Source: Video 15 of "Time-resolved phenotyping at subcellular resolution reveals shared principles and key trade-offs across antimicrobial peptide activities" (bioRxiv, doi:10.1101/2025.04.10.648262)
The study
The authors use time-lapse fluorescence microscopy to compare how natural antimicrobial peptides and synthetic mimics affect E. coli as single cells, dense populations and biofilms.

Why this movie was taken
It belongs to a set testing six peptides, one per biofilm, alongside an untreated control. E. coli ATCC 25922 carrying a GFP plasmid was grown on glass in static wells for 3 h at 37°C, washed, then filmed. Tur1A, a proline-rich peptide, was added at twice its minimal inhibitory concentration (measured in dilute culture) about 1 h after imaging began. Green: GFP-expressing cells. Magenta: SYTOX Orange, a dye reporting cells with a permeabilized inner membrane. Left: 3D side views of GFP (top) and SYTOX Orange (bottom); right: overlay from above. Deconvolved widefield z-stacks, 40X, 0.6 µm steps, every 30 min; printed clock 0 to 23 h. Scale bars 20 µm.

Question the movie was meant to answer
How do biofilm biomass and inner membrane integrity change, if at all, after Tur1A is added?

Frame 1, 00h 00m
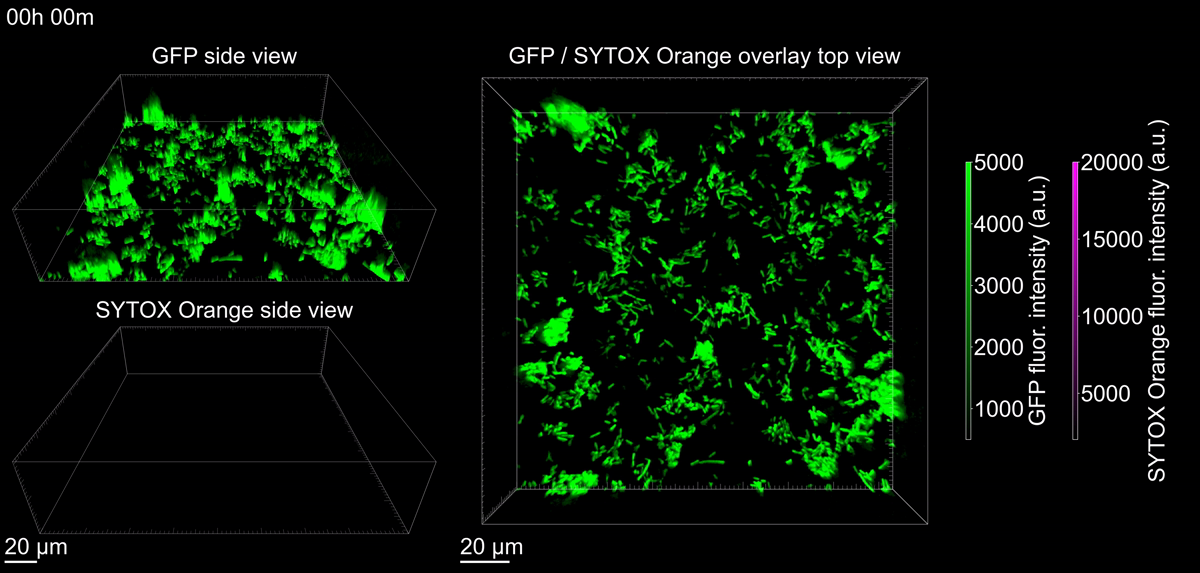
This is a young E. coli biofilm. Cells that held on to the glass through the wash are dividing into small clusters, which would normally spread, merge and thicken, bound by adhesive fibres and secreted matrix (unlabelled here). Each cell makes GFP from a plasmid, so GFP tracks biomass, but it also depends on continuing protein synthesis and on the cytoplasm staying sealed. SYTOX Orange is kept out by an intact inner membrane and lights up on nucleic acids once that barrier fails.

Tur1A, due in about an hour, is a dolphin proline-rich peptide. In other work it binds the ribosome's exit tunnel, strongly inhibits protein synthesis and permeabilizes E. coli only weakly (PMC7582929). Many such peptides enter through the SbmA transporter, but loss of SbmA raised the inhibitory concentration of Tur1A and its relatives no more than twofold, so it probably has other routes (PMC7582929). The test is therefore whether biofilm growth halts, and whether membranes fail early, late or not at all. The dense population may also dilute the peptide per cell, since its dose was set in dilute culture.

For now, the community is patchy and untreated: single rods and loose groups lie mostly flat with bare glass between them, and a few dense microcolonies rise above the surface. No SYTOX Orange signal is visible at this display range, so the cells' inner membranes appear intact.

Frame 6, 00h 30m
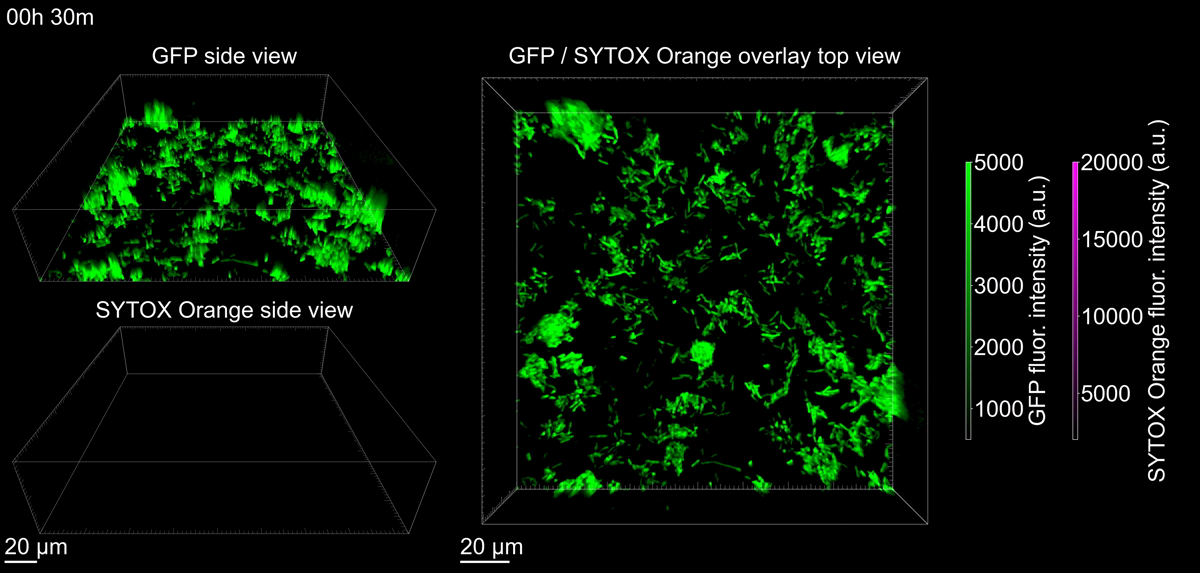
The untreated biofilm is still being built, mainly through growth of existing clusters. The compact microcolony near the middle has become broader and rounder, and the large one at the back corner has also spread. Division of cells held together by adhesion would do this, though cells joining from the liquid could contribute.

Between the clusters, the single layer is being rearranged more than filled. Many rods have changed position or orientation, and cells beside the central microcolony now form a curved, end-to-end string around bare glass. Dividing cells push on their neighbours, and weakly held cells can detach and resettle; half-hour gaps cannot separate these. Coverage has clearly not doubled, so division may be slow or some daughters may be leaving the surface.

Some scattered rods look dimmer, perhaps because growth dilutes GFP or because of bleaching. SYTOX Orange remains undetectable, so there is no sign of membrane failure before Tur1A arrives. This shifting is the baseline for judging the peptide.

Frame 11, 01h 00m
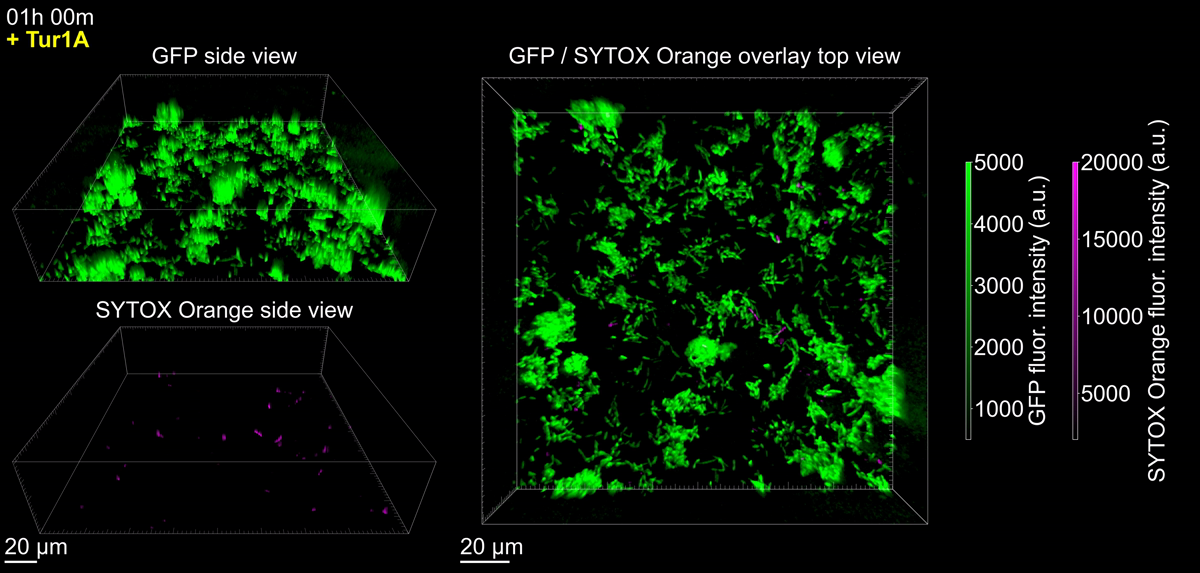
The biofilm gains ground overall up to the point where Tur1A appears: GFP-covered area rises by about a quarter in this half hour, after barely changing in the one before. Loose groups have filled in, the central microcolony is wider with a new lobe on one side, and a neighbouring patch has rounded into a compact colony. The curved string of cells is still in place and looks thicker. GFP is also brighter in many cells, which argues against progressive bleaching as the cause of the earlier dimming. Growth probably accounts for most of the gain, although drifting cells may also have settled, and it probably predates any peptide effect.

One raised colony goes the other way. The large one at the back corner has lost or folded back its outer, left-hand part and changed shape. Liquid flow during peptide addition may have torn or shifted it, since tall, loosely anchored material feels most drag.

SYTOX Orange now marks about a dozen or so scattered cells. Several are thin rods with little GFP, as expected if the membrane failed and GFP leaked out. Nearly all other cells still exclude the dye, so there is no rapid, widespread lysis. These few could be early Tur1A casualties, cells damaged by the addition, or already dead cells newly stained if dye and peptide were added together.

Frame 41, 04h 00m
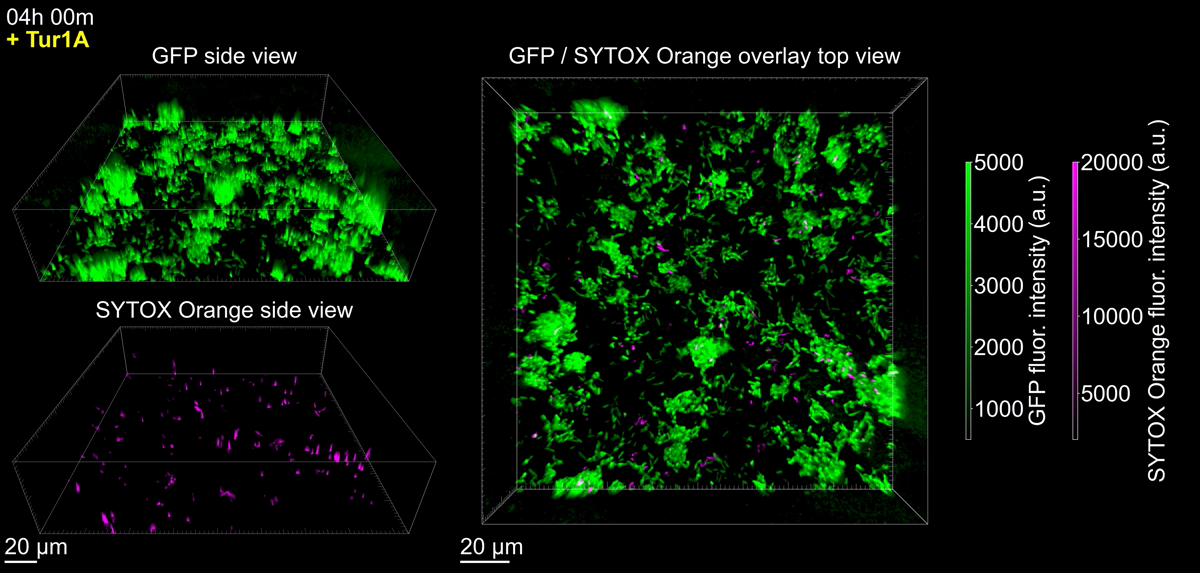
Growth stalls almost as soon as Tur1A is present. Between 1h and 2h GFP coverage stops rising, and the cells cease to rearrange: before the peptide the layer reorganized markedly every half hour, whereas from 1h30m its pattern barely changes from one time point to the next. Over the whole three hours coverage gains only about 7%, against about a quarter in the half hour before. The central microcolony no longer widens and bare glass stays largely open, with a few scattered rods added. This fits ribosome stalling: without new protein, cells cannot keep building mass, dividing and pushing on neighbours. Their GFP persists because it is stable and remains trapped behind intact membranes, so bright cells are not necessarily active ones.

Membrane failure comes later and in a minority. SYTOX Orange-positive cells increase only slightly until about 2h 30m, then accumulate faster to roughly 70 to 100 by 4h, including a group along the large colonies at one side. Staining of cells already dead at addition cannot explain this continuing rise. The delay suggests that permeabilization is probably secondary to arrested synthesis, although slow peptide penetration or a direct membrane effect in heavily loaded cells remains possible.

Most biomass stays put, but the curved string beside the central microcolony thins from 2h30m and by 4h has lost its middle, leaving only short pieces. One of its cells had taken up dye by 1h30m. Cells held end to end, with few neighbours, probably let go more easily than packed ones.

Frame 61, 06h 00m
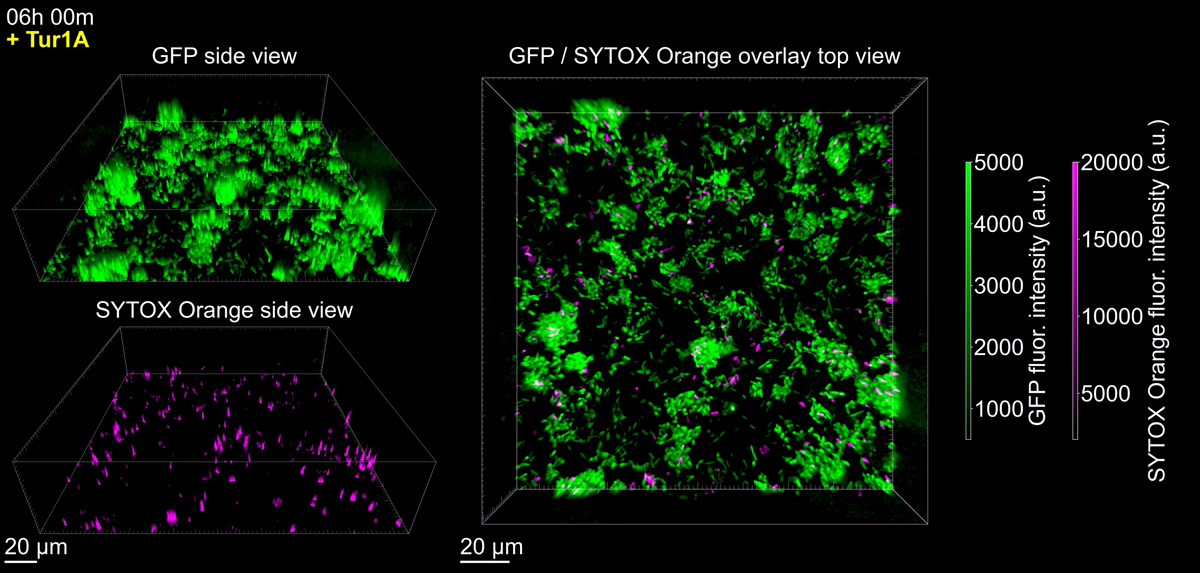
The biofilm is now held in arrest while inner membranes keep failing cell by cell. The central microcolony and the large edge colony keep nearly the same outlines, bare glass stays open, and the short remnants of the curved string persist without rebuilding. Five hours after Tur1A appeared there is neither regrowth nor widespread dispersal, as expected if translation stays blocked while adhesion and matrix, made earlier, still hold cells in place.

SYTOX Orange-positive cells rise gradually to not quite twice the 4h number, with no sudden wave. They appear both among isolated rods and inside dense colonies, notably the edge colony, so clustering does not fully protect cells. Several overlap bright GFP there, which could mean recent or small breaches through which GFP has not yet escaped, or simply stacked neighbours. Some stained cells between clusters vanish or shift, so loosely held dead cells probably detach and these counts understate cumulative failure. Most cells still exclude the dye, but that shows sealed membranes, not viability.

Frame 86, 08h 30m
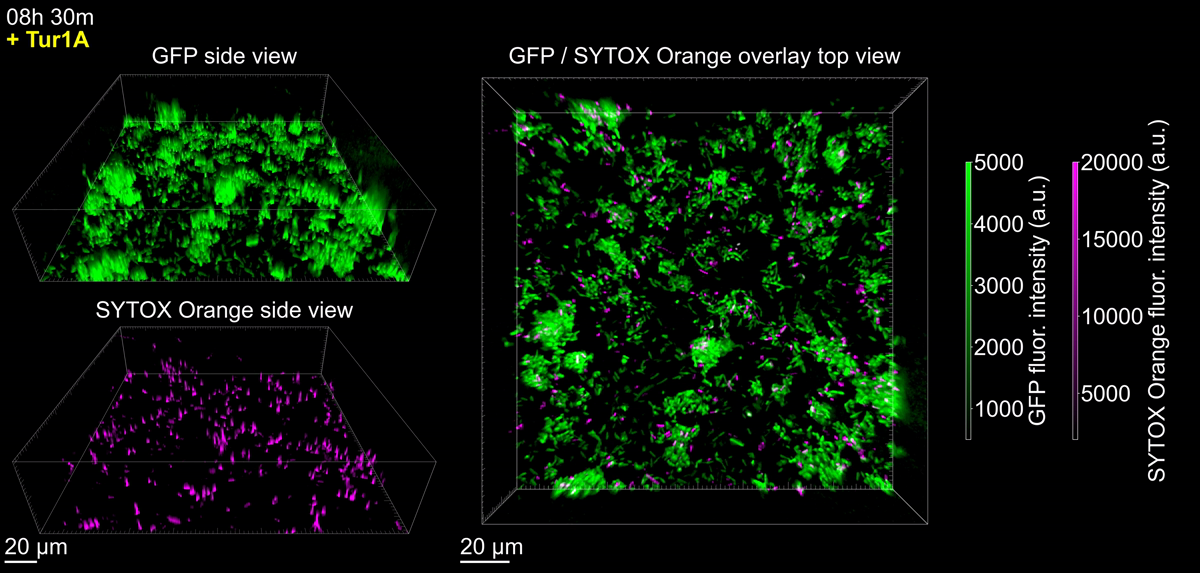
Inner membrane failure keeps accumulating across the arrested biofilm at much the same pace as before. SYTOX Orange-positive cells increase by about half, from roughly 180 to 270 resolved spots; the rise is fairly even up to 8h, at some 40 to 50 per hour, and then pauses in the last half hour. They appear almost everywhere at once, among flat rods and within colonies, rather than spreading from an edge. That pattern suggests cells individually reaching a breaking point after hours without new protein, perhaps as envelope upkeep fails, though slowly accumulating peptide acting on membranes would look similar.

Stained cells now also sit above the glass at the large back-corner colony, in or loosely over its raised part, so height gives no clear protection.

Biomass still holds: the colonies keep their outlines, with no regrowth. Between them the single layer looks somewhat sparser and dimmer, consistent with GFP leaking from breached cells or a few rods detaching. GFP therefore falls far less than membrane failure rises, and most GFP-bright cells still exclude the dye.

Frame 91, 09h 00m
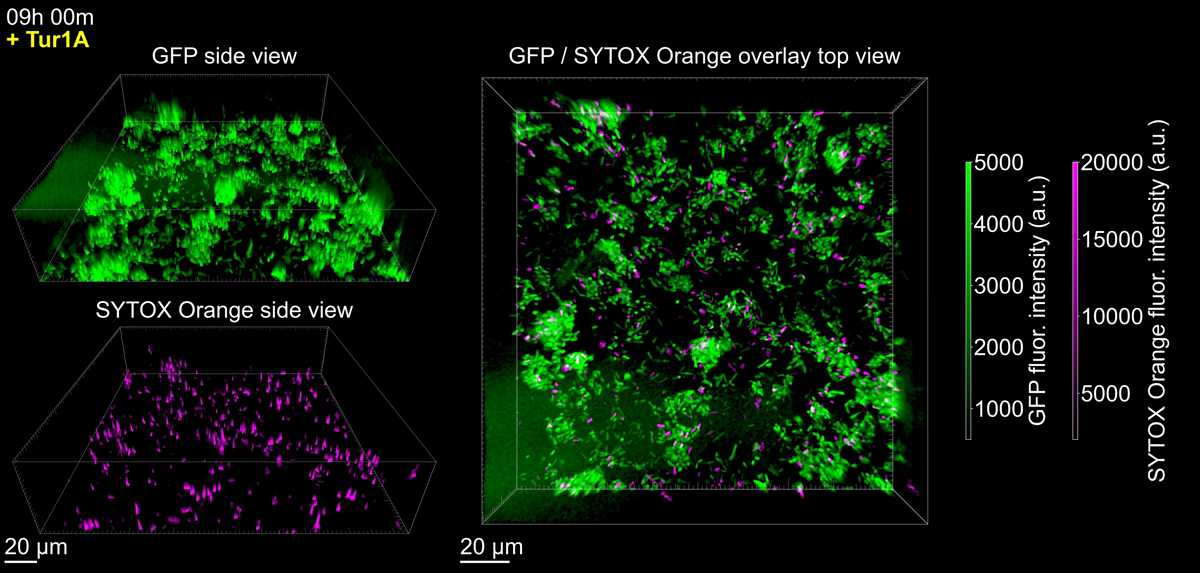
The biofilm remains arrested, and the diffuse GFP-channel glow that has appeared over one front corner is not new growth. Beneath it the same colonies and most of the same rods stay in place, while the glow itself is smooth, shows no resolvable cells and extends up through the imaged volume. It is probably out-of-focus light from a GFP-bright clump drifting above the biofilm, so GFP totals here would overstate biomass. GFP released from breached cells is less likely, because free protein would disperse through the liquid within minutes rather than stay in one corner. If it is a clump, its origin is unknown: no colony in view has visibly lost a piece.

Inner membrane failure resumes after its brief pause. SYTOX Orange-positive cells rise by a little under a tenth, including one beside the small round colony near the left edge, but the increase is scattered and the glow brings no matching local burst of staining. Most GFP-bright cells still exclude the dye.

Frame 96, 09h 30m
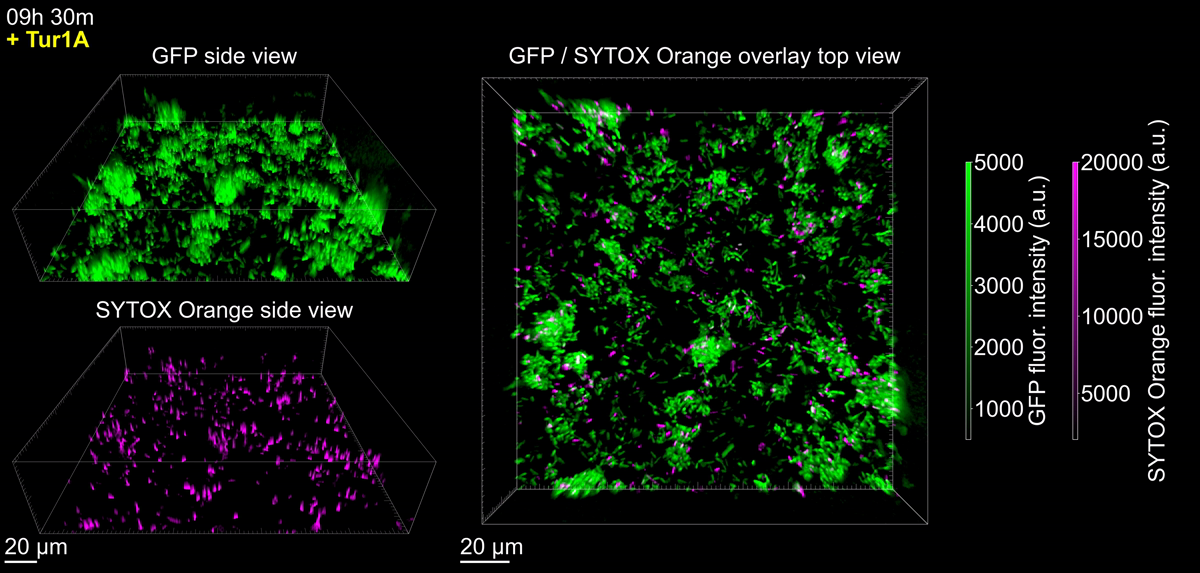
The biofilm stays arrested, and the front-corner glow has gone within half an hour while the colonies and most rods beneath it remain. This supports a passing clump above the biofilm rather than growth, and because GFP brightness there drops without matching loss of attached cells, that drop is not biomass killing.

Loosely held material is still turning over at the margins. A dim, blurred patch beside an elongated group toward the left has disappeared, as have a few SYTOX Orange-positive cells beyond the front edge, while the main colonies keep their outlines. These were probably weakly tethered or drifting cells.

Membrane failure continues slowly overall, with one local exception: just in front of the small round colony near the left edge, several SYTOX Orange-positive cells now sit among GFP-bright rods where few were evident before. They may have failed in place, or a small group may have settled there, perhaps from the clump; the earlier glow could also have hidden some GFP cells. Most GFP-bright cells still exclude the dye.

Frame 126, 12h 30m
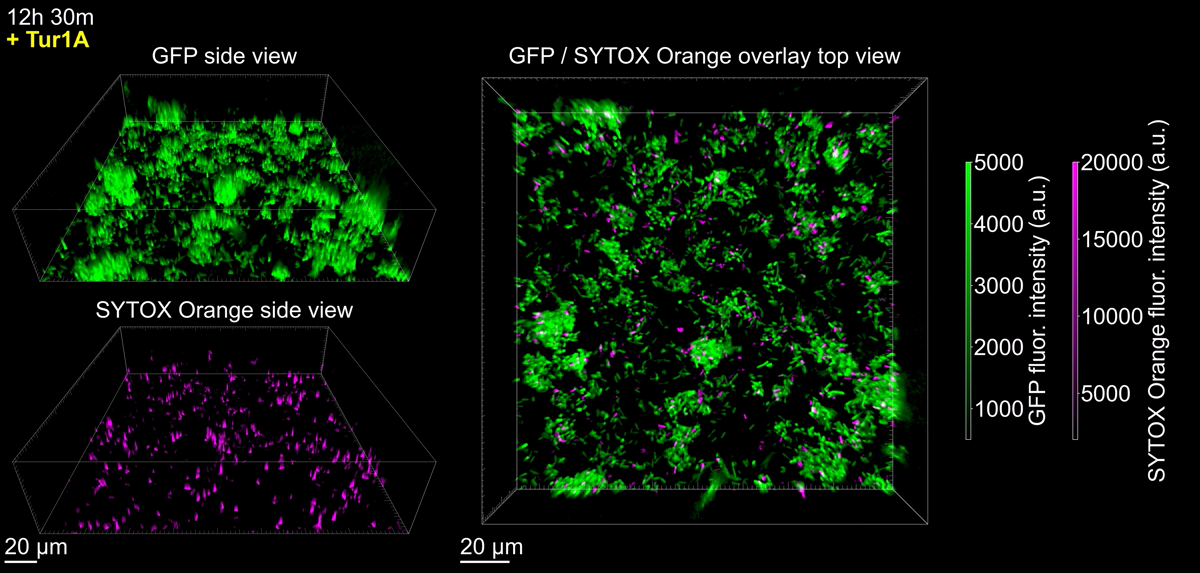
The arrested biofilm has passed its peak of visible membrane failure: dye-positive cells stay at about their highest level until roughly 10h, then slowly become fewer and dimmer. New failures no longer outpace loss of stained cells or of their signal.

Loosely held dead cells are probably washing off. A SYTOX Orange-bright clump appears at the back edge around 10h30m and is gone an hour later, and the stained group in front of the small round colony near the left edge has largely disappeared. Breached cells may also lose dye-binding nucleic acid as it degrades or leaks out; bleaching could add to the dimming. Membrane resealing is a weaker explanation, since bound dye would tend to stay inside.

The main GFP-bright colonies keep their outlines, with no clear regrowth. A few rods have shifted or settled on open glass, and a blurred GFP-bright body beyond the front edge at 12h30m is probably loose material. Most GFP-bright cells still exclude the dye, so permeabilization seems to have levelled off well short of the whole population.

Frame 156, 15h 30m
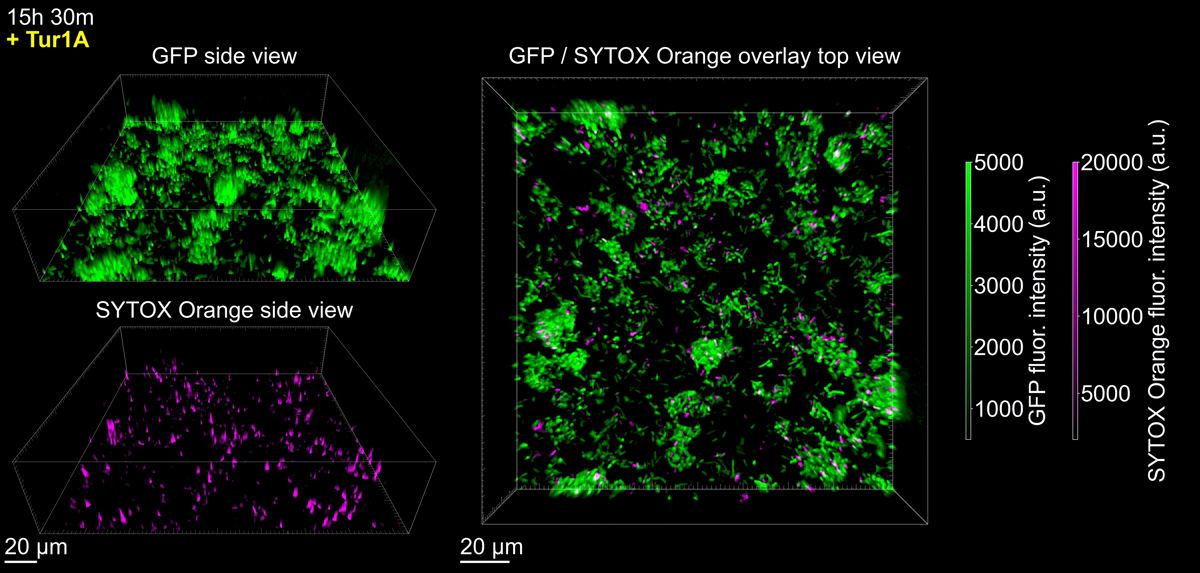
The biofilm remains arrested more than 14 hours after Tur1A appeared, and it is losing cells mainly from its loosely held layer. The main colonies keep their outlines without regrowth, so there is no sign that translation has recovered enough to rebuild biomass. Between them, rods thin out: a bare patch widens near the back-left corner, and a small group toward the back becomes sparser. Matrix and cell-to-cell contacts probably hold the colonies, while isolated cells detach or dim as GFP leaks out.

SYTOX Orange-positive cells slowly become fewer and fainter in the flat layer, but a compact set persists in the large colony at the left edge. It strengthens by about a fifth between 12h30m and 14h30m, then falls back to near its starting level by 15h30m. Breached cells there are probably retained better than in the open layer, with some new failures added for a time. The slow decline in staining therefore need not mean recovery. Most GFP-bright cells still exclude the dye. The blurred body beyond the front edge was gone by 13h, consistent with loose material.

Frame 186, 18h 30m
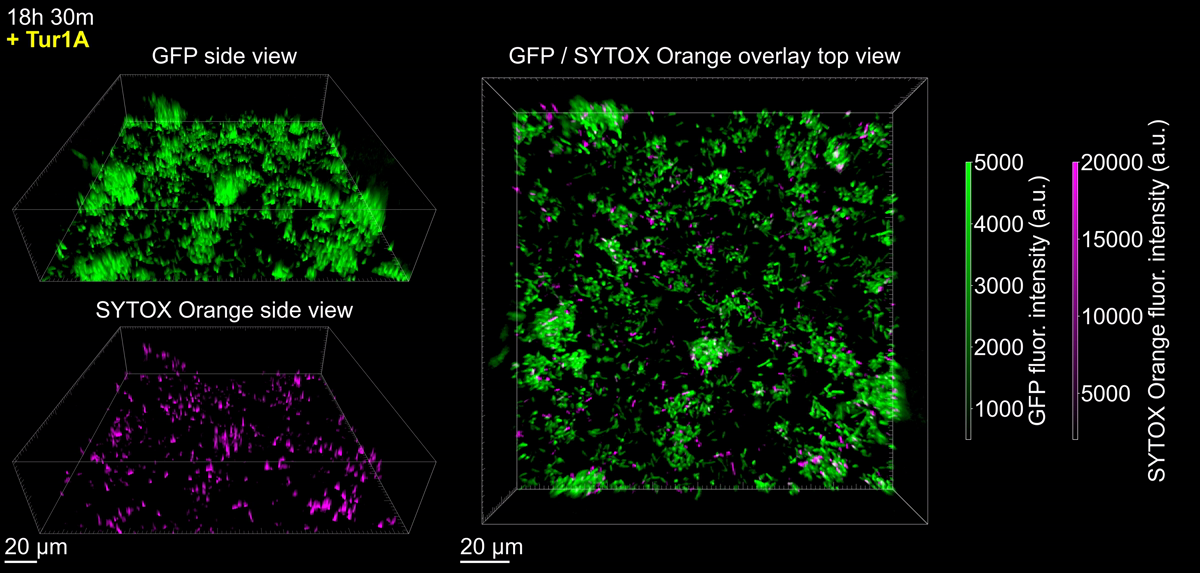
Inner membrane failure turns upward again, chiefly inside the dense colonies of a biofilm that is still arrested. SYTOX Orange-positive cells reach a low at about 16h, then rise by roughly 15% by 18h30m. In colonies the number of stained spots climbs by about two fifths across the interval, while the flat layer shows no net gain. The central microcolony keeps its outline but gains several stained cells by about 17h, and the colony near the front-right corner also carries more. By 18h to 18h30m, stained cells sit high on or beside the raised back-left colony. Packed cells may simply be failing later, through slower peptide exposure or prolonged arrest, and colonies probably also retain their dead better. Many stained cells still overlap GFP, through incomplete leakage or stacked neighbours.

Retention is not permanent, though: stained area in the left-edge colony shrinks by more than a quarter, through detachment or loss of stainable nucleic acid. Loose material still passes: a GFP haze at 16h30m and a mixed GFP and SYTOX Orange clump at 17h each disappear within half an hour. Neither marks growth or lasting colony loss.

